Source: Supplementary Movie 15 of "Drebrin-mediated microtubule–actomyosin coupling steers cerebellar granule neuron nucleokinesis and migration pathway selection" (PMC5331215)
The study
The authors examine how microtubules and actomyosin work together in migrating mouse cerebellar granule neurons, using drebrin, a protein that binds f-actin and the microtubule plus-end protein EB3. Neurons are purified from postnatal day 7 cerebellum, nucleofected and filmed in culture.

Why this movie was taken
It is the perturbed condition of a tubulin photoactivation test; a control cell is in a separate movie. The cell overexpresses EB3M, the drebrin-binding region of EB3, used as a dominant negative to titrate drebrin away from microtubule plus ends. Red is RFP-UTRCH-ABD (f-actin). Green is photoactivatable EGFP-alpha-tubulin, switched on by a brief 405-nm pulse in the dilated proximal leading process to mark a patch of microtubules. Single panel, confocal time-lapse; 80 frames, about 15 s apart by the printed clock (0 to 19 min 45 s). Scale bar 10 µm. The paper's matching figure places the soma at the top and the leading process pointing down; it is not stated that the movie has the same orientation. Whether the first frame precedes the pulse is not stated.

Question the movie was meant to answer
When EB3M is overexpressed, does the photoactivated tubulin mark change position relative to the soma and leading process, and if so in which direction and how far?

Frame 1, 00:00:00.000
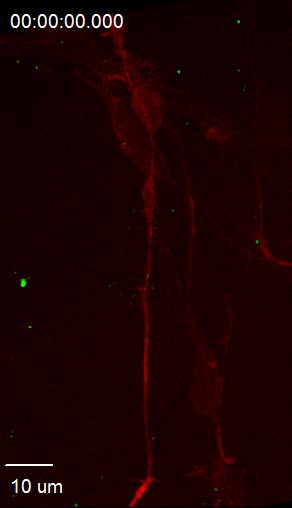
This is a cerebellar granule neuron poised for two-stroke migration. Its pear-shaped soma narrows into a leading process at least 70 µm long, with a swelling about 10 µm ahead of the cell body. A second soma lies alongside, and another labelled neuron sits near the distal part of the process. From other work on these neurons, such a dilation forms when the centrosome and cytoplasm advance, and the nucleus then follows. Actomyosin in the proximal leading process is thought to generate pulling force, and microtubules link that force to the soma. Drebrin, bound to both f-actin and EB3 at growing plus ends, could couple the two networks. Here EB3M should occupy drebrin and keep it off those ends, and a marked patch of microtubules will report whether the array still shifts.

At this moment the UTRCH-ABD probe shows f-actin in the soma cortex, through the swelling and along the shaft, strongest at the far end, where fine protrusions splay out. The swelling carries no concentrated photoactivated tubulin; the bright specks lie mostly outside the cells and are probably debris. The frame therefore probably precedes the pulse, leaving soma and dilation as the reference points for any later movement.

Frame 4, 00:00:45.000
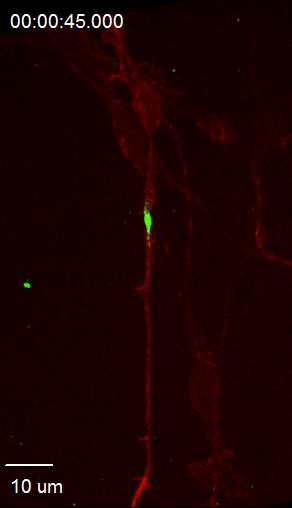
The neuron's microtubule array now carries its mark: the pulse fell between 30 and 45 s, converting tubulin in a patch about 5 µm long at the distal end of the swelling and just beyond it. This confirms that the opening frame preceded activation. The soma and dilation have kept their positions, so the sudden signal reports photoconversion of tubulin already there, not transport into the site. Fainter, patchy signal reaches a few micrometres into the swelling and down the shaft. It could be partial activation at the edges of the pulse or unpolymerised tubulin diffusing away; only the fraction held in polymer should remain as a compact mark, though the saturated core hides any gradient within it.

F-actin stays dynamic, with a small side protrusion appearing near the mark by 30 s while a longer one persists mid-shaft, so EB3M has not halted local actin remodelling. The mark's centre lies roughly 6 µm ahead of the swelling's centre, the baseline for judging movement.

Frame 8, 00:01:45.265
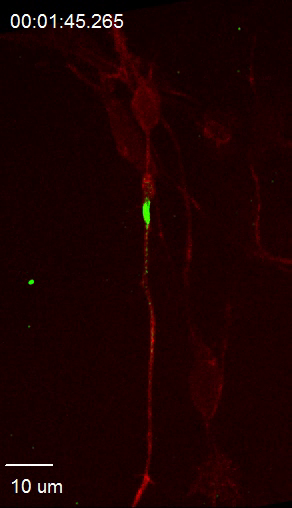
The marked microtubules have begun to shift, by about 1.5-2 µm toward the soma, while the cell body hardly moves. The swelling retreats about 2 µm, as far as the mark, and the side protrusion on the shaft somewhat less, so this early shift is probably the proximal process being drawn back as a unit rather than polymer sliding through it. With drebrin titrated away, microtubules may be less well held against rearward pull, but a minute of drift cannot establish that.

The photoactivated signal rises by about half between 0:45 and 1:00, so activation probably ran on past the first marked frame. From then the mark stays compact, about 6 µm long, so most of its tubulin is probably held in polymer. Faint tubulin filled the swelling at 1:00 and dwindled by 1:45, while specks spread more than 10 µm down the shaft; this fits a diffusing unpolymerised pool, though it could include growing microtubules. The f-actin-rich side protrusion shortens as the shaft kinks toward it, suggesting local tension on an adhesion there.

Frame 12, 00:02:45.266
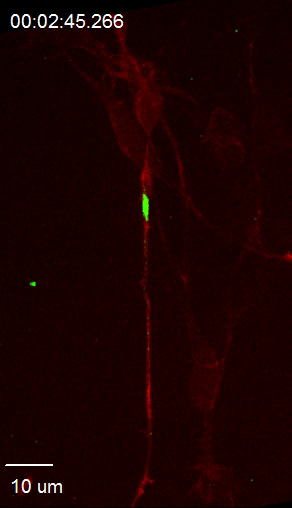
The marked microtubules continue toward the soma, a little over 1 µm further and mostly after 2:15, for a total near 3 µm since activation. The swelling draws back with them by a similar distance, so the array still has not clearly slid relative to the proximal cytoplasm. The mid-shaft protrusion and the distal f-actin-rich tip, however, now hold position. This refines my earlier reading: the retreat is concentrated in the proximal process, and the shaft between the mark and that protrusion must be stretching or letting microtubules slip past its cortex. Without drebrin at plus ends, actomyosin anchorage may no longer resist a soma-directed pull, but that remains a guess.

UTRCH-ABD has brightened in the swelling since activation, to about half again its opening level, while the soma's signal stays level. F-actin is therefore probably accumulating locally, or the dilation is compacting as it is drawn back. The soma itself does not move. The mark stays about 6 µm long while tubulin specks along the shaft fade, consistent with a stable bundle and a dispersing soluble pool.

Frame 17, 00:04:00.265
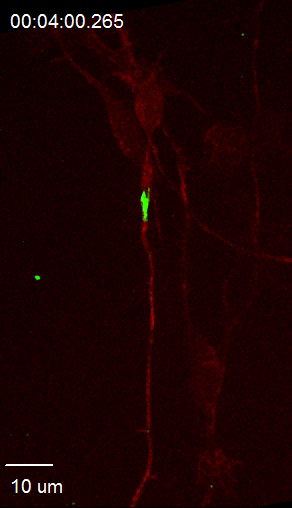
The marked array is no longer simply drifting as one block. Its soma-facing edge advances another 1 µm or so while its distal edge barely moves, lengthening the mark to about 7 µm. From 3:15 that leading edge forks, and by 4:00 a broad prong and a thinner strand reach along opposite sides of the swelling's distal end. The persistent fork suggests that some microtubules are sliding toward the soma past others still held back, perhaps splaying around organelles, although growth using photoactivated tubulin could contribute. This qualifies my picture of a single intact bundle.

The mid-shaft protrusion disappears, and from 3:30 the shaft bows away from its former site, consistent with release of the tension I inferred there. A short f-actin protrusion stands off the distal shaft again. The soma stays nearly in place, so there is still no nuclear advance. The swelling's UTRCH-ABD signal falls by roughly a third while the soma's does not, so the f-actin gathered there during the retreat is probably dispersing as the swelling's retreat slows.

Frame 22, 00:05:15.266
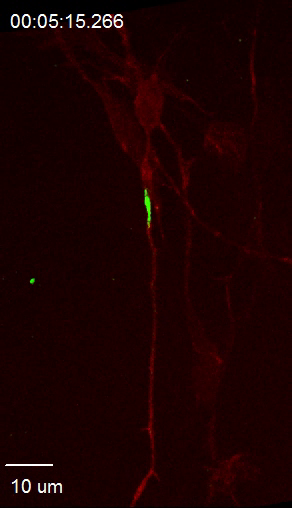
The soma-directed shift of the marked microtubules has paused, and the array has become longer and thinner in place. Its soma-facing end stays within about 0.5 µm of its 4:00 position, while a weaker tail reaches just over 1 µm farther down the shaft, making the mark roughly 8 µm long. The tail shows as specks at 4:15, vanishes, then returns at 5:00 and 5:15, so it may be a few microtubules slipping distally, reuse of photoactivated tubulin, or faint polymer moving through focus. It is not yet convincing forward transport.

The fork resolves into one main strand with a faint remnant beside it, and the mark narrows and tilts with the shaft. Its microtubules have probably been drawn into line as the process changes shape: beyond a kink below the mark, the shaft straightens, as if under distal tension. My earlier suggestion of persistent sliding by prongs is therefore weaker. Soma and swelling hold position, so no nuclear advance accompanies this rearrangement, while f-actin remains strong at the distal end.

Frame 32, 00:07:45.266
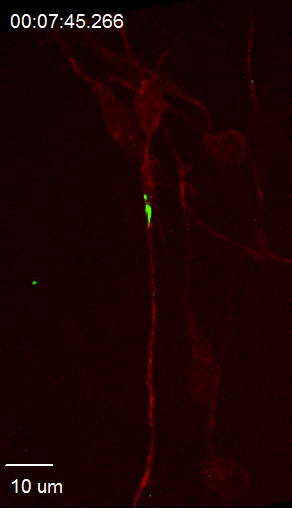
The marked array has stopped moving toward the soma, and its soma-facing end thins and recedes about 1 µm, while the distal limit barely changes. That end flickers: paired specks at 6:30 and 7:15 sit on opposite sides of the process, the mark is continuous again at 7:30, and at 7:45 a bright piece about 1 µm long appears separated from a main mark of some 4.5-5 µm. I dismissed the fork too readily: two strands probably persist there and move in and out of focus. The signal as a whole has dropped by about a quarter since 5:15, so bleaching or slow turnover could explain the receding end better than severing. Because signal is lost from one end, the shift of the bright centre away from the soma is not good evidence of forward transport.

The soma stays put and the swelling moves little, so there is still no nuclear advance. The neighbouring soma, by contrast, starts moving the opposite way to this cell's leading process, by about 2.5 µm, so cells in this culture can still translocate. Distally, the f-actin-rich side protrusion and branch point disappear as the shaft smooths, so actin remodelling continues while the array stalls.

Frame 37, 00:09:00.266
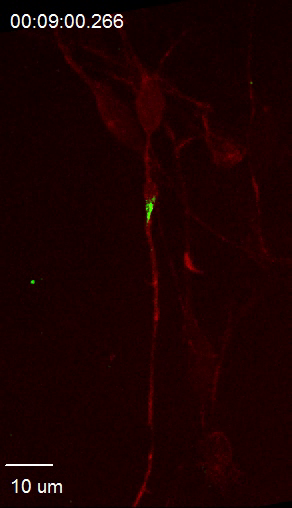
The swelling is reorganising around marked microtubules that do not advance with it. From 8:15 it compacts from an elongated dilation into a rounder body, its centre moving roughly 2-3 µm away from the soma as the neck between them lengthens and thins. The soma holds still, and the mark's distal limit draws back slightly, so the array ends up closer to the dilation because the dilation came to it. Cytoplasm or organelles moving forward within the process could explain this, uncoupled from these microtubules, but local contraction could too.

The mark is continuous again at 8:00, so the gap at 7:45 was probably a strand out of focus. By 9:00 its soma-facing end splays into several strands flanking the swelling's base, probably pushed apart by it. The neighbouring soma moves another 2 µm or so away.

Beside this cell, an f-actin-rich enlargement travels about 12 µm along another neurite within about a minute, faster than typical growth-cone advance and more like retraction or recoil.

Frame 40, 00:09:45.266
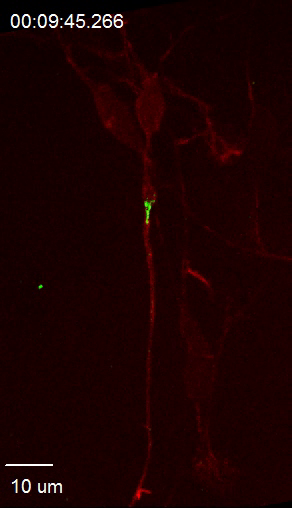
The marked microtubules stay in place while their soma-facing ends keep rearranging around the swelling. The patch's distal limit holds within about 0.5 µm, so there is still no forward transport. Two main strands now form a persistent fork. One reaches about 2 µm along the swelling's flank at 9:30, but by 9:45 it is a short side branch with isolated specks, so probably single filaments bending or moving through focus rather than net growth.

The swelling lengthens back toward the soma from 9:30 and narrows, so the compaction and apparent advance I described at 9:00 were at least partly reversible. The soma does not follow, which argues against a committed migration stroke.

Actin remains active at the periphery: from 9:15 a side protrusion rich in f-actin grows near the distal tip. The enlargement on the neighbouring neurite slows to about 3 µm over 45 s, fans out, then narrows into a bar. That looks more like a remodelling growth cone, weakening my recoil reading.

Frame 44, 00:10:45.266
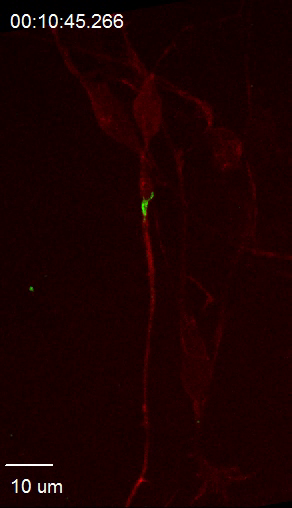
The marked microtubules begin to shift toward the soma again. The bright distal limit recedes about 1.5 µm, mostly between 9:45 and 10:30, and the mark's centre moves about 1 µm the same way, while the main soma-facing end stays near its earlier position. The f-actin-rich patch on the shaft just beyond the mark does not follow, so a gap opens between them, as if microtubules were slipping past local actin. Because a faint tail persists beyond the bright part, depolymerisation, bleaching or strands leaving focus could account for some of this.

The array is clearly a fork of at least two strands at 10:15, open toward the swelling and joined distally. Its side branch, which I described as short with isolated specks, is a persistent strand about 2-3 µm long along the swelling's flank. Its link to the main mark disappears at 10:30 and returns at 10:45, favouring bending or focus over severing.

The soma makes no clear advance. Actin still remodels: the distal side protrusion shrinks, and the neighbouring neurite's bar thins into a curved branch tipped by a small bulb, further weakening my recoil reading.

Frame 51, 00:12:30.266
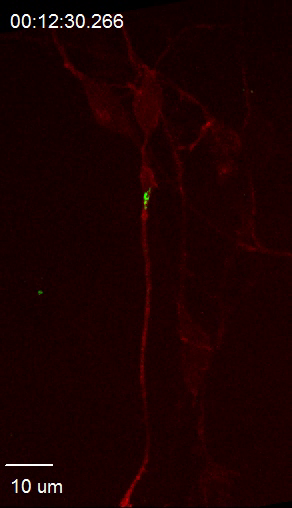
The marked microtubules continue their slow shift toward the soma. The main bundle's soma-facing end and the bright distal limit both move about 1.3-1.6 µm, with most of the distal withdrawal by about 12:00. Because both ends move the same way, loss of distal signal alone is less likely than in the previous interval, and rearward displacement of polymer becomes the better reading. The f-actin-rich patch just beyond the mark now moves toward the soma by about the same distance, so array and neighbouring actin are probably being drawn back together here, rather than the microtubules slipping past it as they seemed to a minute earlier.

The side branch folds closer to the main bundle; its tip moves only about 0.7 µm, so the strands are rearranging as they shift.

The swelling compacts again by 12:15, leaving a thin neck, with little net advance of its centre. The soma does not follow, so this looks like another shape fluctuation rather than a migration stroke. Nearby, a neurite repeatedly extends and withdraws an f-actin-rich branch.

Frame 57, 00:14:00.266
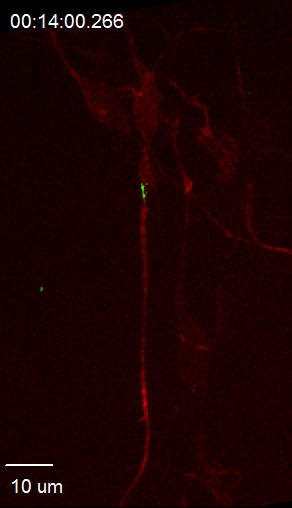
The marked microtubules make another step toward the soma, and most of it is quick: the array hardly moves until 13:45, then by 14:00 both ends lie about 1.4-2 µm closer to the soma than at 12:30. The swelling elongates back toward the soma in the same half-minute, thickening the neck, so array and proximal cytoplasm are probably drawn back together. The f-actin-rich region beyond the mark follows by only about 1 µm and a gap opens between them, consistent with microtubules slipping past local actin, though fading distal signal may exaggerate it.

At 13:15 the array is a clear V, its two strands open toward the swelling. By 14:00 one strand dominates beside faint specks, so the other has probably bent or left focus.

The soma moves forward by perhaps 0.5 µm, no more than its earlier wobble. UTRCH-ABD strengthens in the distal half of the shaft, where a small side protrusion appears, while the far end dims: actin is redistributing, without pulling microtubules forward. The neighbour's f-actin-rich branch withdraws.

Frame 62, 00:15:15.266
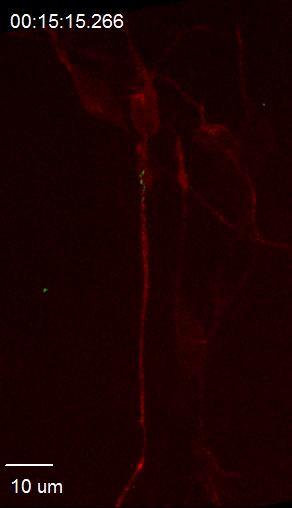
The marked microtubules make their clearest move into the swelling, yet the array does not travel as an intact block. Its soma-facing end advances about 2.5 µm, mostly between 14:15 and 14:45, and then slows. The bright part's distal limit follows by a similar distance, but dim specks stay about where the old tail lay, so some polymer is probably left behind while the rest slides. The mark now spans about 7 µm as broken, weaker segments along one flank of the swelling. Depolymerisation, bleaching or strands leaving focus could all cause that beading. The V reappears at 14:30, supporting my view that the second strand had only bent or left focus.

The swelling remains elongated toward the soma. The cell body begins to round up, its front moving forward only about 0.5 µm as f-actin brightens on its trailing shoulder, so the array closes on the soma almost entirely by its own movement. This fits a soma-directed pull that weakened drebrin coupling fails to resist.

Farther out, the small side protrusion disappears, and the process kinks sharply at a spot rich in f-actin. The neighbour's enlargement draws into a spindle.

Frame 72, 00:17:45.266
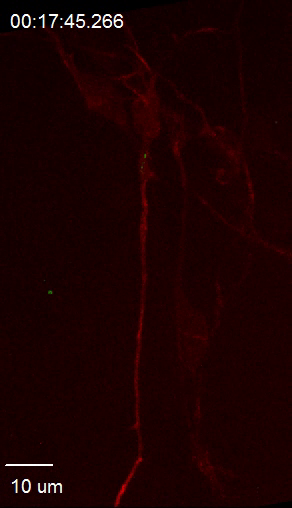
The marked microtubules keep sliding toward the soma and now pass a landmark in their own cytoplasm. Their soma-facing end advances about 3 µm, in small steps until 17:15 and then by more than 1 µm before 17:45, closing to roughly 3-4 µm from the cell body. The swelling narrows into a side bulge that stays put: the mark lay beside and beyond it at 15:15 but ends up almost entirely on its soma side. This is the clearest sign so far that polymer slides relative to local cytoplasm, rather than being carried back with it. Weakened coupling to actin could permit this. The motor is unknown; dynein at the soma and the base of the process, thought from other work to pull on microtubules (PMC4289176), is one candidate.

Only a few faint segments spanning about 3 µm remain, so bleaching, focus or depolymerisation probably exaggerates the distal retreat. The soma now does edge forward: it has rounded, and its front lies about 1 µm farther along than at 15:15. That is small beside the array's opposite movement and short of a migration stroke.

F-actin remodels throughout: a protrusion on the distal shaft grows, then shrinks by 17:45. The neighbour's enlargement disperses, and an f-actin-rich, branched structure like a growth cone appears closer to this soma by 17:00, then narrows.

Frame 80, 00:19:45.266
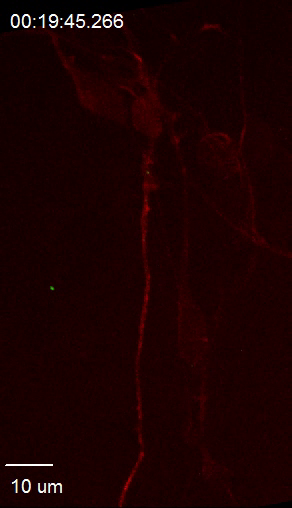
The marked microtubules take one last visible step toward the soma and then become too faint to follow. Their soma-facing piece advances about 1 µm by 18:00, to within roughly 2-3 µm of the cell body, then disappears by 18:30. Afterwards only isolated specks flicker along the neck, so the speck farther from the soma at 19:45 is not good evidence of forward transport. Bleaching, focus, turnover or dispersal could all have erased the array.

The side bulge now moves about 1.5-2 µm away from the soma, most clearly after 19:00, and flattens. It was therefore a less secure landmark than I implied, though it held still during the earlier slide. F-actin concentrates just beyond it around 18:45-19:00, so actin remodelling continues. The front of the soma settles back by about 1 µm, so its small late advance is not developing into a stroke.

Overall, the mark's soma-facing end travelled roughly 11 µm toward a soma that itself advanced only 1-2 µm, late in the movie. Losing drebrin coupling could explain this, but only the control cell can test that.

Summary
In migrating granule neurons, actomyosin pull in the proximal leading process is thought to act on microtubules linked to the soma; drebrin may couple f-actin to EB3 at plus ends. Here EB3M should weaken that coupling. The pulse, first seen at 0:45, marked microtubules at the distal end of the swelling. The array shifted about 3 µm toward the soma by 2:45, together with the proximal cytoplasm, then forked by 4:00. It stalled from about 5:00 to 9:45, its soma-facing end thinning and receding while its strands rearranged. Soma-directed movement resumed between 9:45 and 10:45, slowly at first and then in steps, the clearest between 13:45 and 17:45, when polymer passed a side bulge that stayed put. The last piece came within 2-3 µm of the cell body at 18:00 and was lost by 18:30. The swelling repeatedly compacted and elongated, and f-actin protrusions came and went. The soma stayed in place until about 13:30, then rounded up and edged forward only 1-2 µm, while an adjacent neuron moved about 10 µm the other way. Actin remodelling therefore continued without a completed migration stroke.

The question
Yes: the marked tubulin moved toward the soma, away from the distal leading process. Its soma-facing end travelled roughly 11 µm by 18:00. A safer figure comes from the mark's centre while it was still easy to see: about 8 µm by 14:45. The soma's own late advance closed only 1-2 µm of the gap. The frames from 0:45 to 4:00 and 13:45 to 18:00 show this best; 9:00 shows the stall. Direction is clear, but distance is only partly answered. The array splayed and faded, so loss of distal signal inflates apparent retreat, and early movement was partly shared with the swelling. The frames after 18:30, including 19:45, cannot report a final position. In the separate control movie the mark holds for about 5 min and then advances about 12 µm as the soma moves forward roughly 15 µm behind it, so mark and soma draw closer in both cells, but only here because the mark goes backward. That contrast fits an EB3M effect, though it is one cell of each kind.

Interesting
First, the array moved in bouts separated by a pause of several minutes, with shifts of 1-2 µm within about half a minute. Motor bursts or sudden release of anchors could explain this. I am moderately confident of the steps, not of their cause. Faster imaging with dynein or myosin II inhibition would test it.

Second, the array repeatedly appeared as two strands along opposite sides of the swelling (4:00, 9:00, 10:15, 13:15). Organelles, perhaps the centrosome, may split the bundle. I am fairly confident of the fork. Co-labelling centrosome, Golgi and microtubules in three dimensions would test the explanation.

Third, coupling between the array and its surroundings seemed to vary. An f-actin-rich patch just beyond the mark stayed put as the array withdrew at 9:45-10:45, moved back with it until 12:30, then lagged at 14:00; the swelling also changed shape on its own. Microtubules may grip actin only intermittently without drebrin, or fading signal may mimic the gaps. I am confident of the patch's movements but unsure of their meaning. Tracking actin speckles, microtubules and nucleus together in control and EB3M cells would help.

